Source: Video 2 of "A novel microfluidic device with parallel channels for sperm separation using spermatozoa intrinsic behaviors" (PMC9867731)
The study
The authors built a chip with four parallel main channels (500 µm wide, 100 µm deep). Hollow obstacles along the channel walls are designed to create low-velocity areas in front of them; each hollow opens into a narrow curved channel (90 µm wide) leading to a reservoir. Fresh human semen, diluted 1:2 in human tubal fluid medium, is injected at set flow rates, and the authors study how sperm respond to flow and to walls.

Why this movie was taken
It is part of the experimental tests of the chip with semen samples, filmed near an obstacle and the opening of a narrow curved channel. It is unstained light microscopy, a single panel, with no fluorescent marker. The sample can contain motile and immotile sperm, round cells and debris. Recordings were acquired at 30 frames per second at a stated magnification of 700X; there is no printed clock, label or scale bar. The flow rate in this movie is not stated (rates tested: 0 to 6 µl/min).

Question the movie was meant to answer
How do sperm and other particles move near the obstacle and the channel opening, relative to the flow and the walls?

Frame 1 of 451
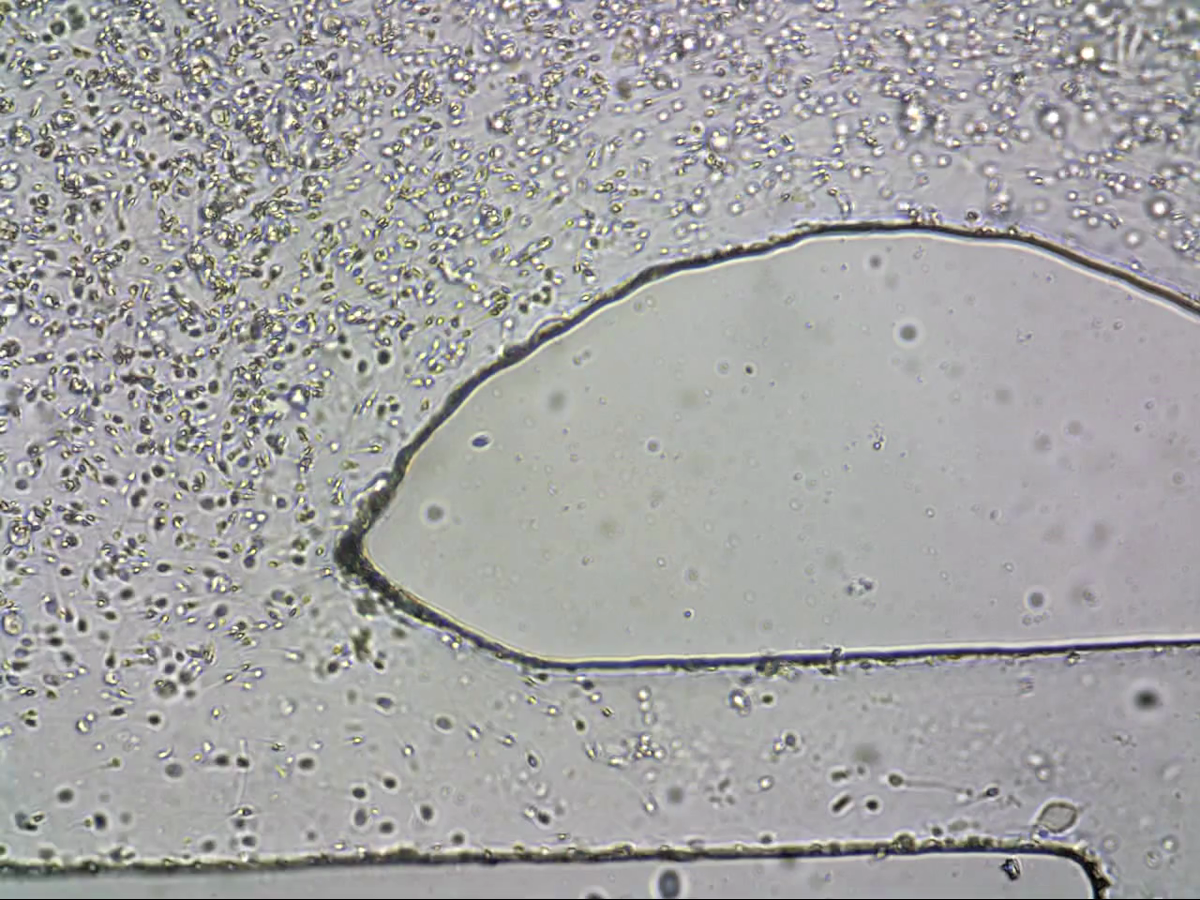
Human sperm crowd the wide main channel around a blunt-nosed obstacle, while a narrow side passage, bounded by the obstacle's flat face and the opposite wall, holds far fewer. Each sperm is a compact, flattened head pushed by a beating flagellum, powered by dynein motors sliding its microtubules. Near surfaces, motile sperm tend to swim along walls, and in moderate shear they often turn to face upstream (rheotaxis), because flow sweeps the tail downstream while the head is held near the wall. Immotile sperm, round cells and debris have no propulsion and should simply follow the fluid, so they act as built-in flow tracers. The experiment asks whether the slow fluid near the obstacle lets swimmers leave those passive paths and enter the opening.

At this moment the sample is already loaded: small oval heads, some with faint tails, overlap at many depths in the 100 µm deep channel, mixed with larger rounded bodies that may be round cells. Density falls toward the side passage, where single heads and tails are easier to follow, and some material lines the walls. That gradient could reflect weak inflow, settling or selective entry. Heads point in many directions with no obvious common alignment, but one frame cannot show flow direction or which sperm are alive and swimming.

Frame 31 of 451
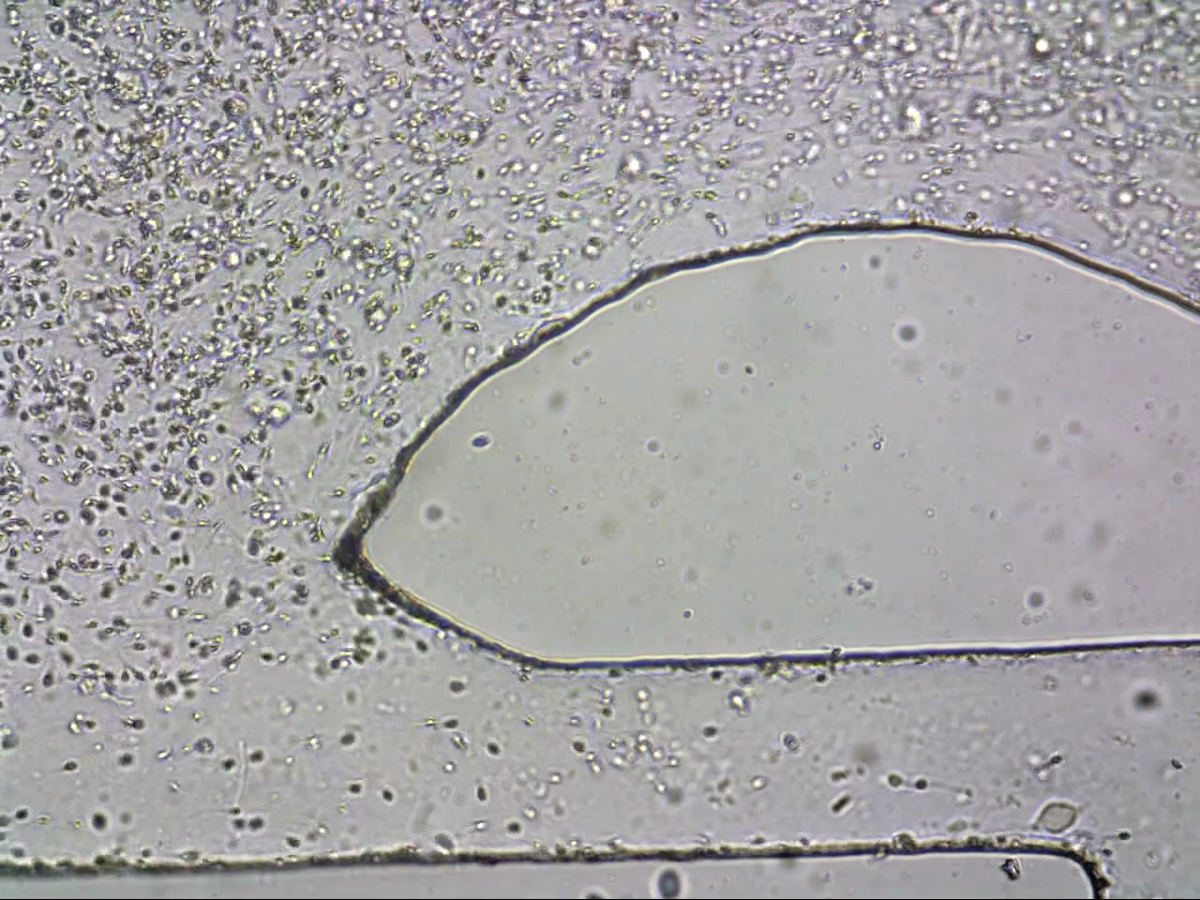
A shared stream already carries the free cells off the nose, away from the obstacle's crest, at about 27 µm/s if the side passage is the 90 µm channel. Sperm and unpropelled bodies move the same way, so flow does most of the rearranging here, and flagellar beating probably adds scatter. Each recorded image is held for about 0.1 s, too long to show the beat itself. A pale elongated clump stays put while a bright body slides along it, so the clump is probably stuck.

Beside the nose, a few slender sperm point their heads toward the crest and trail their tails downstream, the upstream posture known from rheotaxis. At least one still slips backward at 25–30 µm/s: aligned, but weaker than the stream.

The side passage behaves differently. Along its far wall, opposite the obstacle, about 14 heads advance inward at roughly 20 µm/s and none leaves, while along the flat face one leaves at nearly 70 µm/s. Opposite courses in one narrow passage are hard to explain by a single current, so these sperm are probably swimming, and wall-followers are entering. Several heads and the diamond-shaped body stay stuck.

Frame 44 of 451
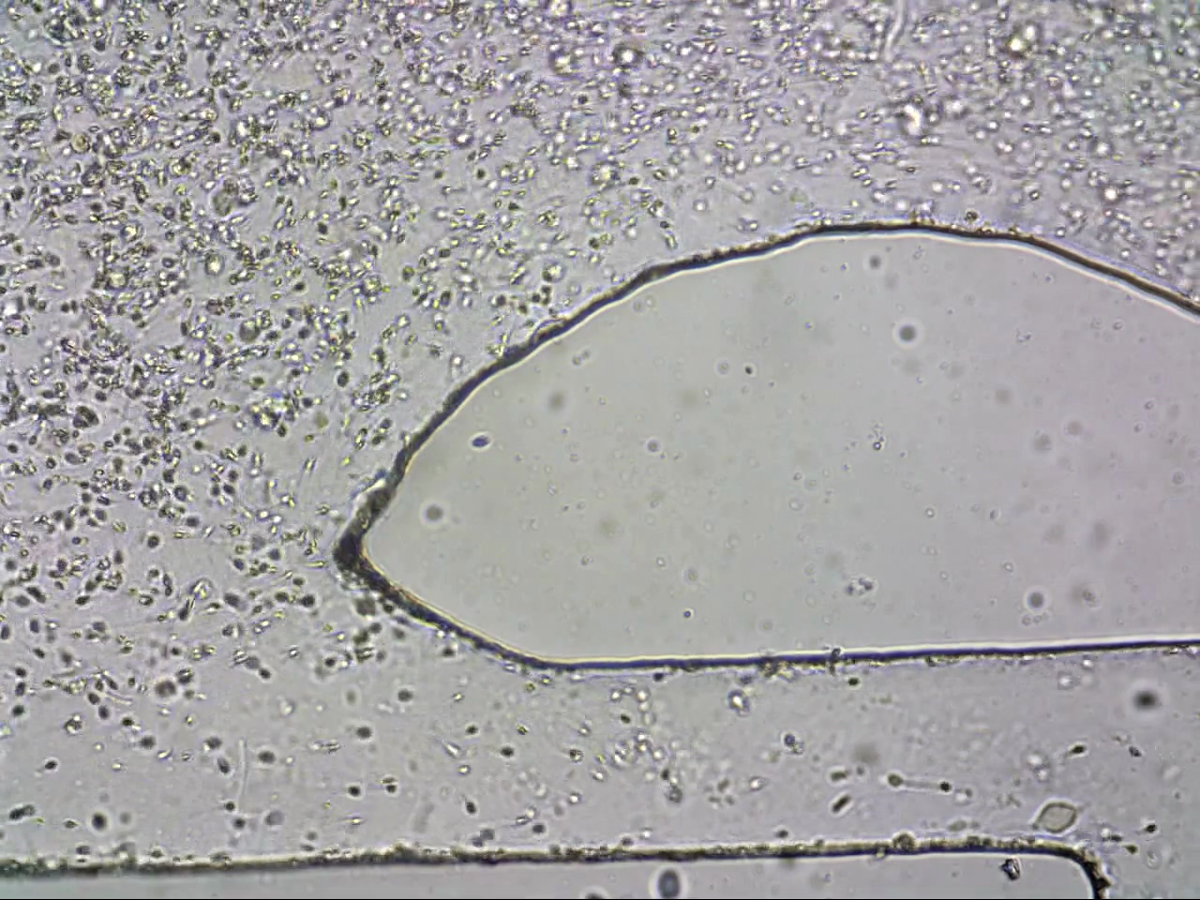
The shared drift now stands out in single bodies as well as in the crowd. Over about 0.4 s, several larger rounded bodies in the crowded channel, probably round cells or aggregates, move away from the obstacle and past its nose, and free heads there drift at about 25 µm/s. An elongated sperm beside the obstacle's upper face also travels along the wall toward the nose. Because the rounded bodies probably cannot swim, the fluid is likely carrying them, at a speed comparable to known human sperm swimming. The pale clump off the nose stays put while neighbours pass it.

Next to the nose, slender sperm still point mostly toward the crest with tails trailing, yet they slip back by about 10 µm. Shear can align a sperm upstream without letting it gain ground.

In the side passage, anchored cells stay fixed while about 14 heads keep advancing inward along the far wall at roughly 18 µm/s, with none going the other way. A free head glides past the tethered sperm's tail at about 25 µm/s, and another sperm leaves along the flat face at nearly 70 µm/s. Self-propulsion explains these differing courses better than inflow.

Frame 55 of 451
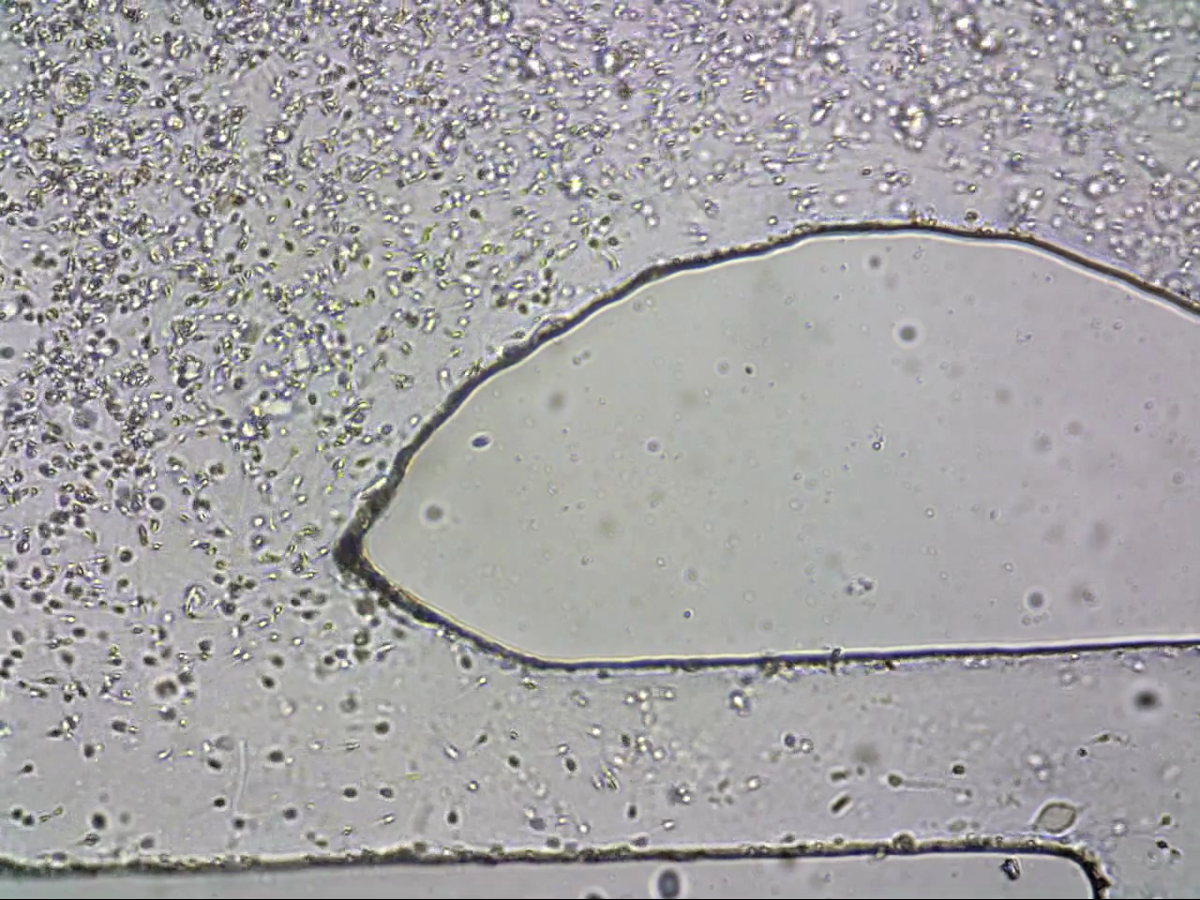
The slow stream is still carrying material from the obstacle's crest toward and past its nose, but not every large body follows it. One bright body, probably a round cell or aggregate, advances that way at roughly 40 µm/s on the same scale, a little faster than the free heads off the nose. A similar body nearer the crest holds its place while cells rearrange around it, and so does the pale clump off the nose. Both are probably stuck to the floor or ceiling, where adhesion resists drag, so only the moving bodies report the flow.

In the side passage, the head that had been passing the tethered sperm's tail turns off it toward the flat face, covering about 10 µm in 0.4 s. It keeps its pace while changing course beside fixed cells, so it is probably swimming. About 13 other heads continue inward along the far wall at roughly 20–25 µm/s, against one going outward. Farther from that wall sperm move both ways, some leaving at up to 65 µm/s. Entry therefore runs mainly along one boundary, which fits boundary-following, a known habit of human sperm in microchannels (PMC7299960).

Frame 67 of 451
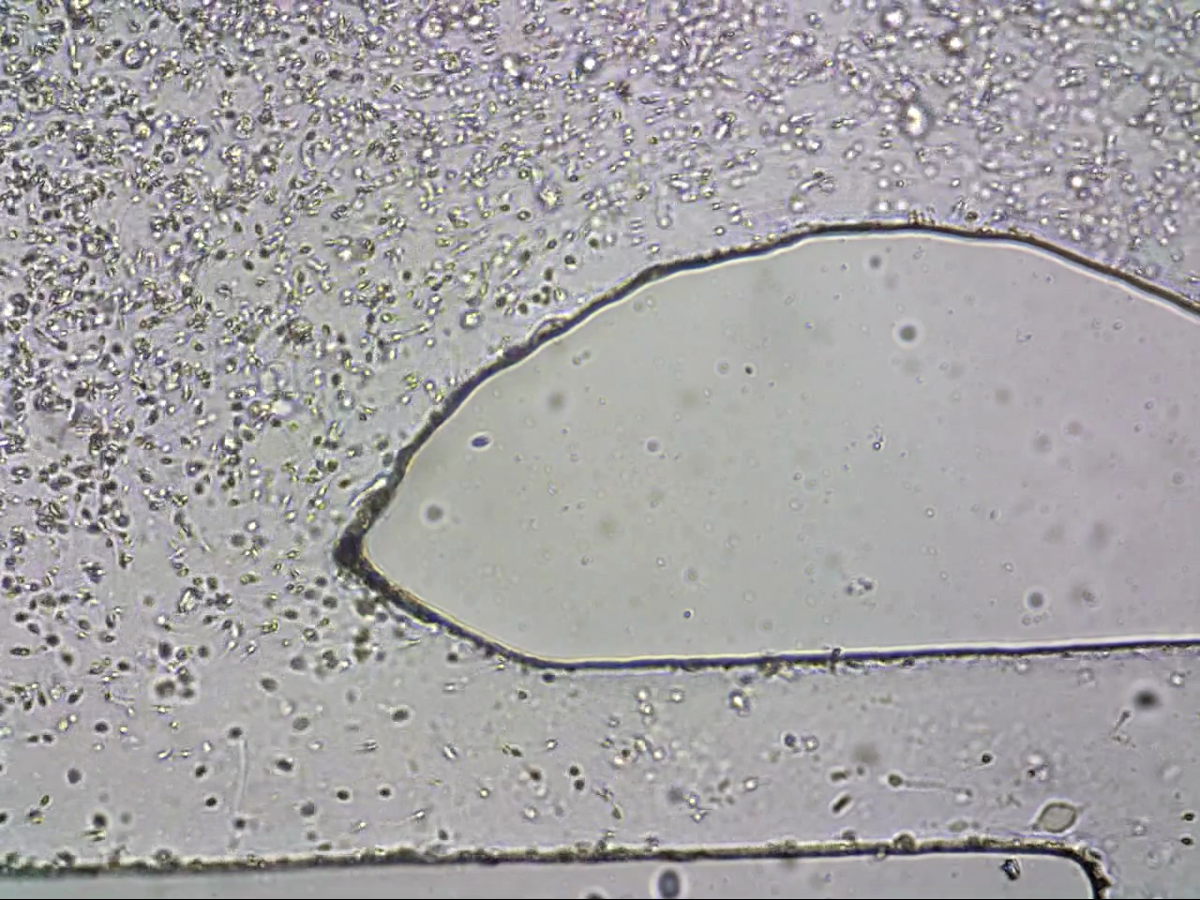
The stream is still carrying unpropelled cells past the nose, now clearly at different speeds. Over 0.4 s, a bright rounded body upstream of the crest and another sliding off the stuck clump each advance at roughly 30 to 35 µm/s, using my earlier scale. A rounded body farther from the wall manages only about half that. Depth probably explains this: pressure-driven fluid is fastest at mid-channel and slowest near floor and ceiling. A pale round cell off the nose and the large body at the crest hold their places, consistent with adhesion.

Small heads off the nose change neighbours more irregularly than these bodies, so swimming probably adds to the drift. In the side passage, anchored sperm stay put while free sperm take their own courses. About 14 follow the far wall inward at roughly 20 µm/s, one compact head begins to cut across toward the flat face at about 60 µm/s, and others leave just as fast. No single current would give such crossing paths, so most of these cells are probably swimming. Their inward bias along the wall is now sustained entry, though it need not be rheotaxis: following a boundary would be enough.

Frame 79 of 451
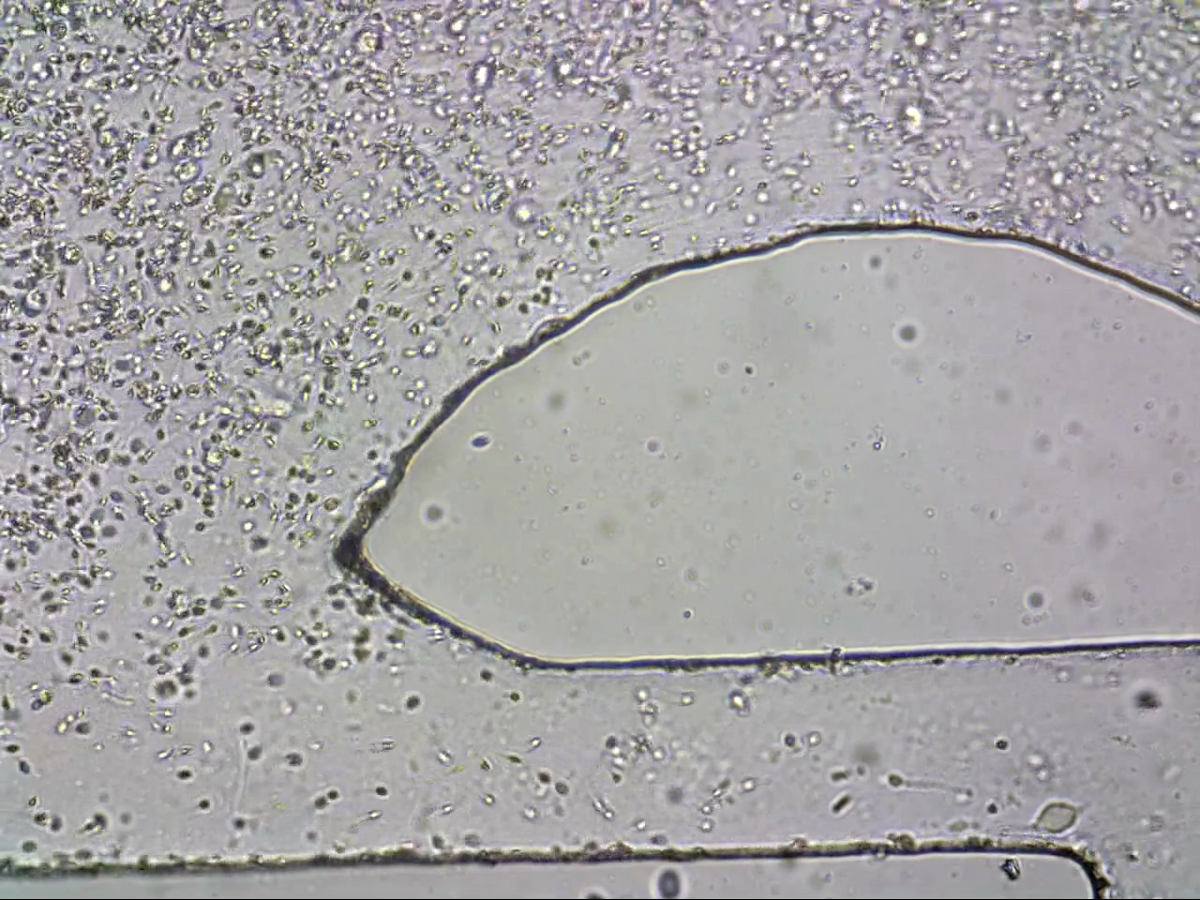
Sperm keep entering the side passage along its far wall, and their paths look like swimming rather than inflow. Over 0.4 s, about 16 heads advance inward along that wall at roughly 20 µm/s, against one going outward, and several heads in the interior also step inward at 10 to 25 µm/s. Taken alone, such parallel steps could pass for carriage. Yet in the same interval half a dozen sperm move outward, the fastest at about 75 µm/s, and another cuts across toward the flat face at about 60 µm/s. The wall is also where fluid should move slowest, so drag there is a poor engine for the most orderly inward traffic. A weak drift beneath the swimming cannot be excluded. The tethered sperm and the diamond-shaped body stay fixed.

In the main channel, rounded bodies still travel past the crest toward the nose at roughly 35 to 40 µm/s, and free heads off the nose at about 34. Sperm entering the passage head in the opposite direction to that stream, but inside they are largely sheltered from it.

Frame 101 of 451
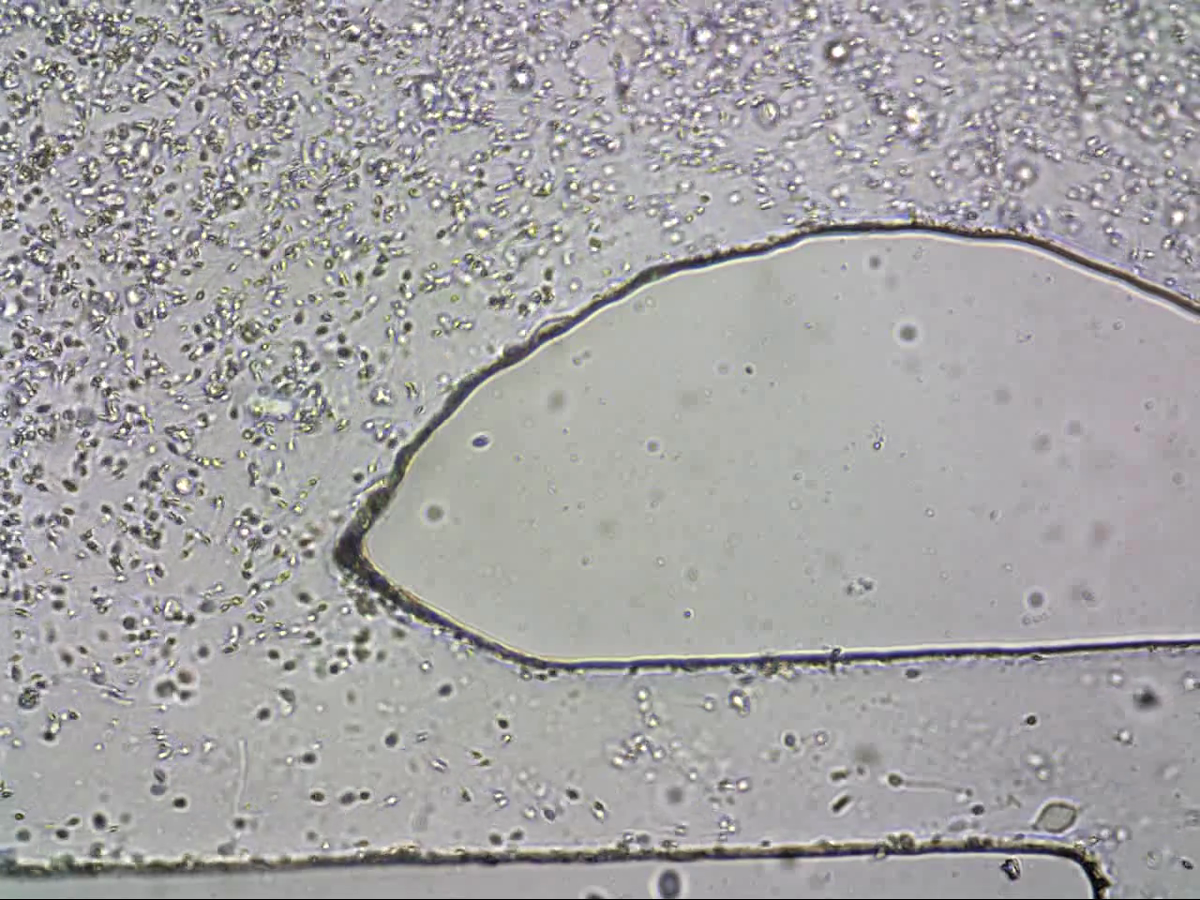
Sperm are swimming through the side passage in both directions, with a steady inward lane along the far wall. Over 0.7 s about 20 heads advance inward there at roughly 25 µm/s, and only two go out. Two neighbouring heads that keep their spacing beside that wall fit wall-followers of similar speed. Away from it, about 14 sperm move inward and 10 outward, the fastest near 80 µm/s. One head completes a straight run from the interior to the flat face at about 60 µm/s. Another, which had come out along the flat face, leaves it where that face ends and heads across the passage mouth, as swimmers tend to do when a wall turns away from them. The tethered sperm, its tail and the diamond-shaped body stay anchored.

Along the obstacle's upper face, a rounded body moves toward the nose at very roughly 45 µm/s, while the pale clump holds. The main stream therefore passively carries what cannot swim, whereas in the sheltered passage flagellar propulsion sets most paths. Entry is visible here; whether flow steers it, as rheotaxis would, is not.

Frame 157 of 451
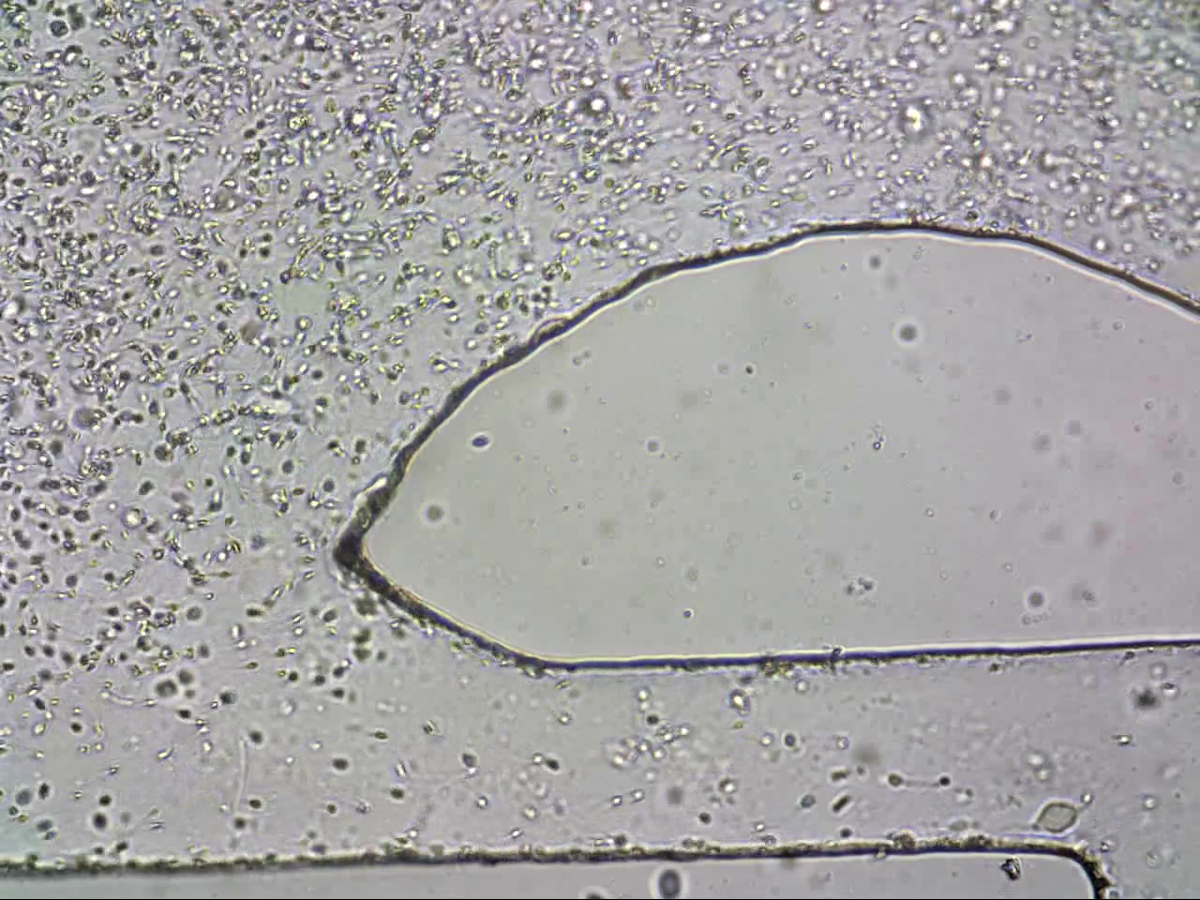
The main stream has quickened while the swimmers in the side passage have not. Free heads off the nose now drift at about 40 µm/s, against roughly 27 in the first second, and a bright rounded body travels past the crest at roughly 60 µm/s, if I have matched it correctly; it may ride nearer mid-depth. Passage sperm still swim at a median of about 25 µm/s. If the stream were drawing them in, they should have sped up too. A rounded body off the nose has left its place, while the pale clump remains.

Along the far wall of the passage about 26 heads advance inward at roughly 20 µm/s and two go out. Near the mouth the fluid some tens of micrometres from this wall still carries cells outward, so the wall-followers there advance against the neighbouring flow. One faster sperm follows the wall, then peels off into the interior at nearly 50 µm/s. Another head lies against the tethered sperm's filament only in passing, having approached from one side at a steady pace. Free cells are replaced without obvious accumulation, as expected where sperm both enter and leave.

